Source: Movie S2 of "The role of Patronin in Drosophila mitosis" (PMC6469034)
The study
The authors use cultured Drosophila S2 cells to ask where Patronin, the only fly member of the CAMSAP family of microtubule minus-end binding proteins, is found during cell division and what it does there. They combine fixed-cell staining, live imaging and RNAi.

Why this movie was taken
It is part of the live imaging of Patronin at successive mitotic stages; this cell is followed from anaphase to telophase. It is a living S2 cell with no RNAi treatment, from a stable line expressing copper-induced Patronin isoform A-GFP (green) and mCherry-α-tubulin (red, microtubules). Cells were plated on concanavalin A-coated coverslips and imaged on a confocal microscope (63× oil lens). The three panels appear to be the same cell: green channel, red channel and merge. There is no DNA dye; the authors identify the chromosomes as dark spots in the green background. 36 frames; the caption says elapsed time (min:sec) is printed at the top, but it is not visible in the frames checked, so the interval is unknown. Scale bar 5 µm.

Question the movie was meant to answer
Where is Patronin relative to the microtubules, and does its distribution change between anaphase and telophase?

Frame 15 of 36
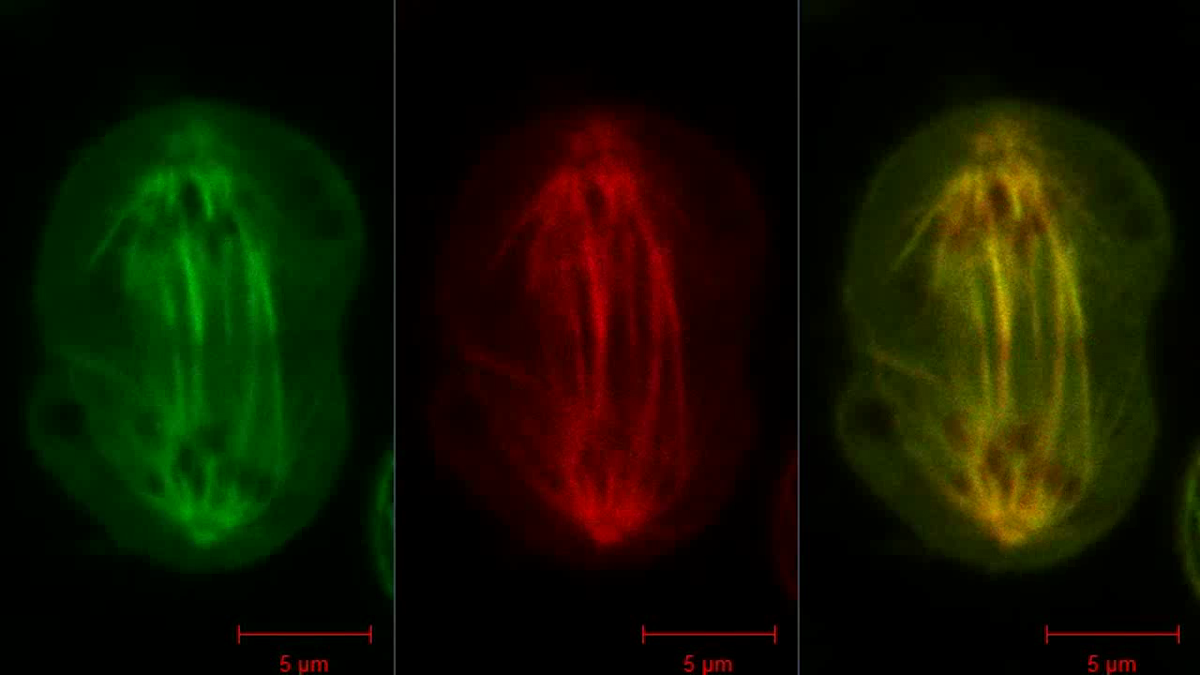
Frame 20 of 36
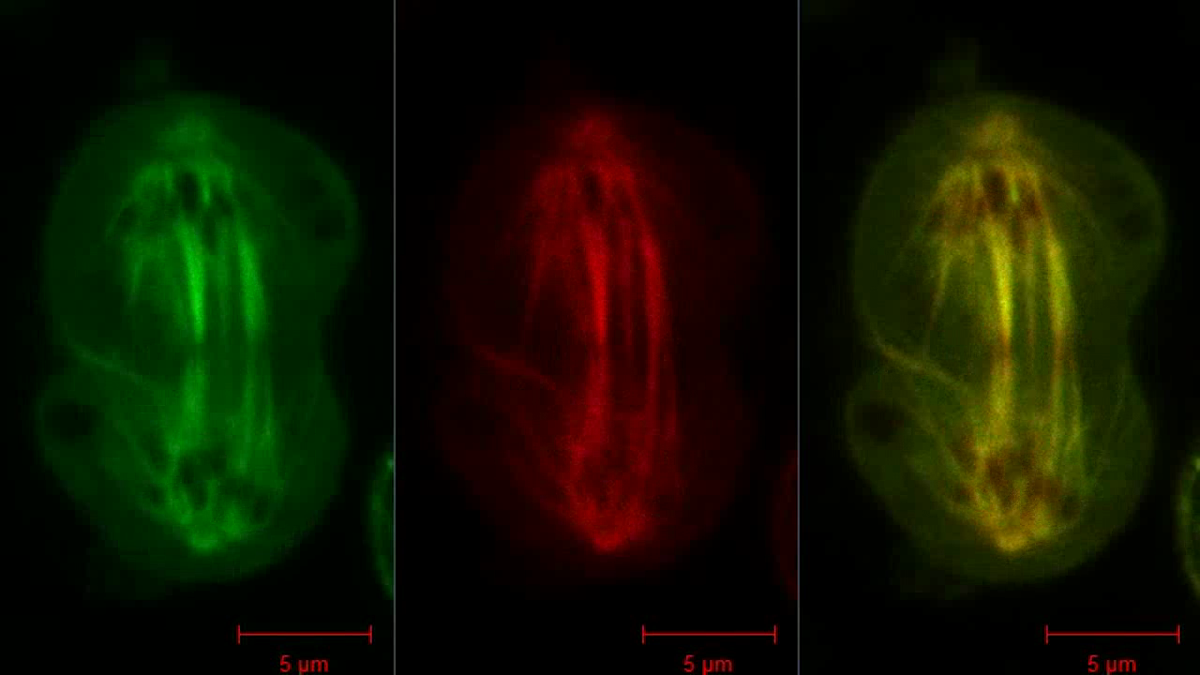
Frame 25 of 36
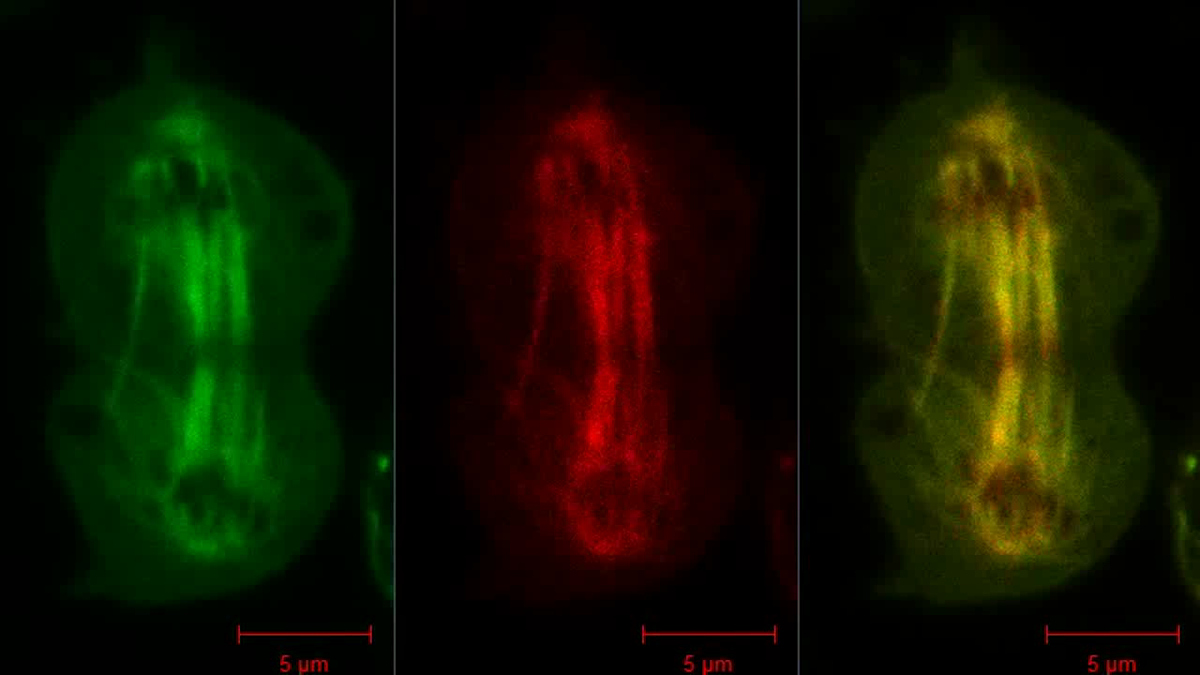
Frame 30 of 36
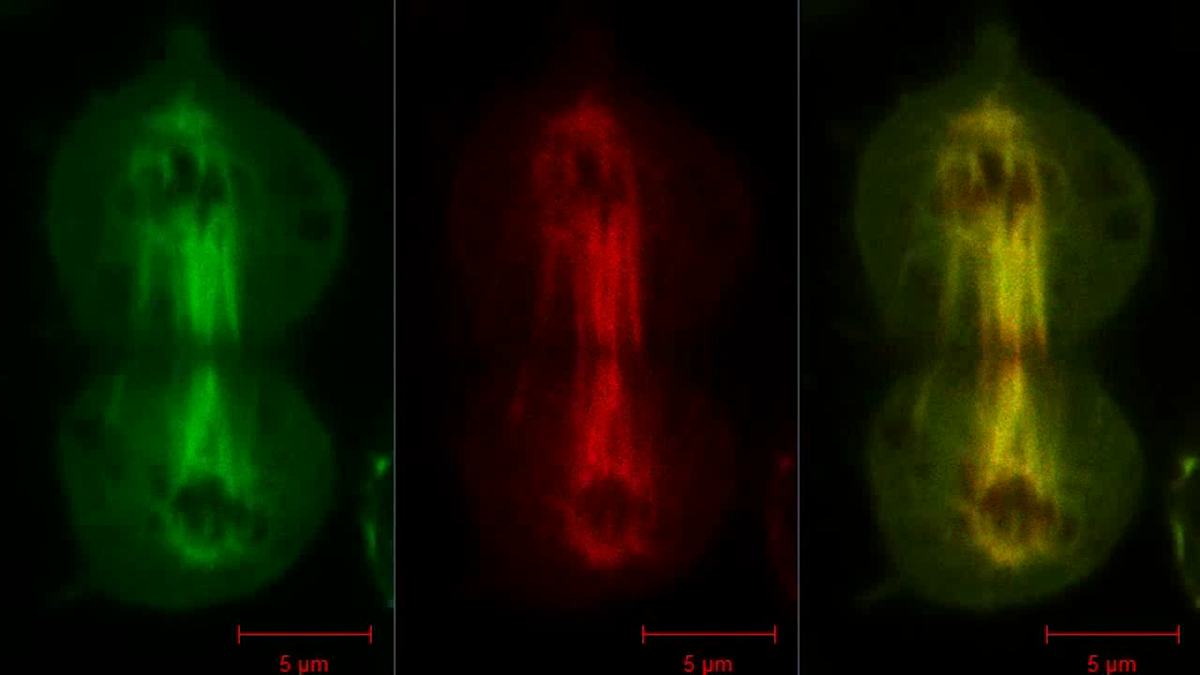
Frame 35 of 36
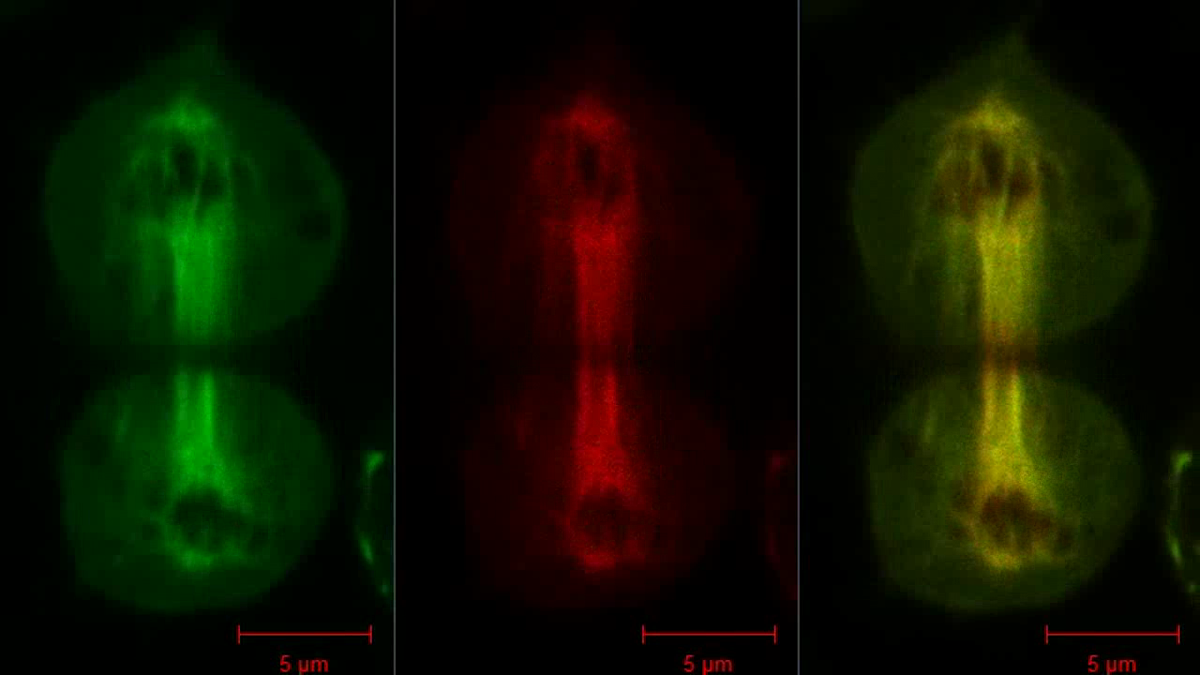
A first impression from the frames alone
Patronin ends sharply on the equator-facing side and extends broadly toward the pole. Frames: bright Patronin segments cover several micrometres of bundle in each half and stop at a fairly sharp equatorial edge that is aligned across neighbouring bundles. They fade less distinctly toward the chromosomes. Tubulin continues across the gap, though dimmer. Inference: simple clustering of minus ends should give the strongest or sharpest signal on the pole-facing side, so a sharp equatorial border points to a boundary set by antiparallel overlap proteins, or to minus ends spread along each half-spindle. This could separate the two readings the notes leave equal. Furrow thinning and defocus limit frames 30-36, so frames 13-25 are the better evidence.

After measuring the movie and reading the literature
Patronin gap is real; one-sided edge isn't general
In this one dividing fly cell the microtubule minus-end protein Patronin is depleted from the middle of the central spindle more strongly than tubulin, as the authors already state, but an edge that is sharp toward the equator and soft toward the pole was clear in only two of four measured bundle segments, and in the better-measured one tubulin shows the same shape.

The tests that could establish the proposed cause cannot be run: this movie has no overlap or plus-end marker, no Feo depletion and no CKK mutant. What follows is description of one cell.

In late anaphase the microtubule bundles between the separating chromosomes have plus ends overlapping at the middle and minus ends toward the poles. The first reader saw Patronin-GFP, a minus-end binder, stop sharply at the equator and fade toward the poles, and suggested a boundary set by overlap proteins.

The gap is real. The Patronin-to-tubulin ratio is lower in the gap than on the shoulder in 17 of 17 frames in each of two bundles, with medians falling from 0.90 to 0.36 and from 0.93 to 0.64. Green is never saturated, and the dip exists at frame 13, before deep furrowing. Tubulin dims there too, by 29-45% against 41-60% for green.

The edge shape is mixed. The brightest bundle, A, does show it: the equatorial edge has the steeper normalised slope in 17/17 raw and 15/17 flank-corrected frames, and A2 agrees at both time points. Erf fits also favoured it in A and B. But B by slope shows it in 2/17 and 0/17 frames, and the lower segment in 3/11 and 3/11. Over all four segments, fixed-line widths favour the claim in 8 of 15 time points, and the whole band in 11 and 6 of 17 frames. Above all, tubulin in bundle A has the same asymmetry in 14/17 and 15/17 frames, so that shape need not come from Patronin. Most edges are also far broader than the bundle's transverse edge.

Edge shape could not separate the models anyway (inference): distributed minus ends, Patronin kept on grown lattice, and exclusion from overlaps all allow an edge at the overlap, and chromosomes bound the other side.

One further description: from frame 13 to 33 the upper equatorial border stays at y 326-329 while the polar border moves 1.2 um poleward. The tubulin borders behave much the same way, which weakens any Patronin-specific reading.

The source paper already reports that Patronin is absent where antiparallel plus ends overlap, in Fig. 1 and the Discussion, and a second live cell in Fig. S3 shows the gap by eye. Asp, another minus-end protein, sits on the nucleus-facing sides of this structure, and S2 plus ends are often only loosely gathered at the equator. The true part is already published; the distinctive part is bundle-specific and, in the best-measured bundle, shared with tubulin.

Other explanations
1. Exclusion wall set by overlap proteins. For: ratio dip 17/17 in both bundles; steep equatorial edge in A and A2; border position steady. Against: B and Alow mostly lack the shape; A's tubulin has it too; most edges are far broader than the transverse limit. Untested for lack of a marker; about 15%. It can coexist with the best explanation.
2. Tubulin amount alone sets the edge. For: tubulin drops 29-45%, and shares A's asymmetry. Against: ratio falls in 17/17 frames in both bundles. About 10% as sole cause of the gap, but likely the main source of A's edge shape.
3. Furrow thinning or defocus. For: deepest dip late (frames 30-36). Against: ratio dip present from frame 13. Under 10% for frames 13-25.
4. Minus ends clustered at one site. Not excluded: edge shape does not discriminate, because Patronin could remain on lattice behind a growing minus end and the chromosomes bound the polar side (inference).

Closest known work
Nearest, opened in passages: PMC6469034 (the source paper) - same gap and same plus-end-overlap reading; what is left as new is only a quantified ratio and a largely negative edge-shape test in one cell. PMC10047693, opened in passages: Asp, another minus-end protein, sits on the nucleus-facing sides of the Drosophila central spindle, with plus ends interdigitating at the centre; differs because Patronin is broad. It also notes that dense midbody proteins block anti-tubulin antibody, which does not apply to live fluorescent tubulin. PMC3080273, opened in passages: S2 EB1 plus ends tightly equatorial in 25% of cells only; no Patronin. PMC11006876, opened in passages: CAMSAP2a/3a on zebrafish central spindle microtubules, citing a fly Patronin role there. PMC11876699, opened: no relevant Patronin passage. Listing only, not opened: PMC11717264 (CAMSAP2 and bridging fibres), PMC6616649 (PRC1/KIF4A overlaps in vitro).

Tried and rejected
Erf fits on ridge tracks (15 errored while printing, table read in 16): favoured the claim in A 15/17 and B 13/17 frames, but the windows split at the peak and some widths hit bounds; rechecked with fixed tracks, lateral jitter, raw and flank versions, where A held and B did not by slope. Flank-subtracted profiles are contaminated by neighbours once bundles merge. Whole-band profiles can blur a bundle-specific edge, so they cannot alone refute A. Fixed lines may drift off curved bundles. Absolute red over time not used: total red rises at frame 23. Movie S1 resolves edges of 0.2-0.3 um, so the method can see sharp ones, but up to 18% of pixels are saturated there; the sharper end varies: big segment equatorial in 4 of 5 frames, low segments polar in 3 of 3, small equal in 2 of 2. Fig. S3 pixels not reachable by script.

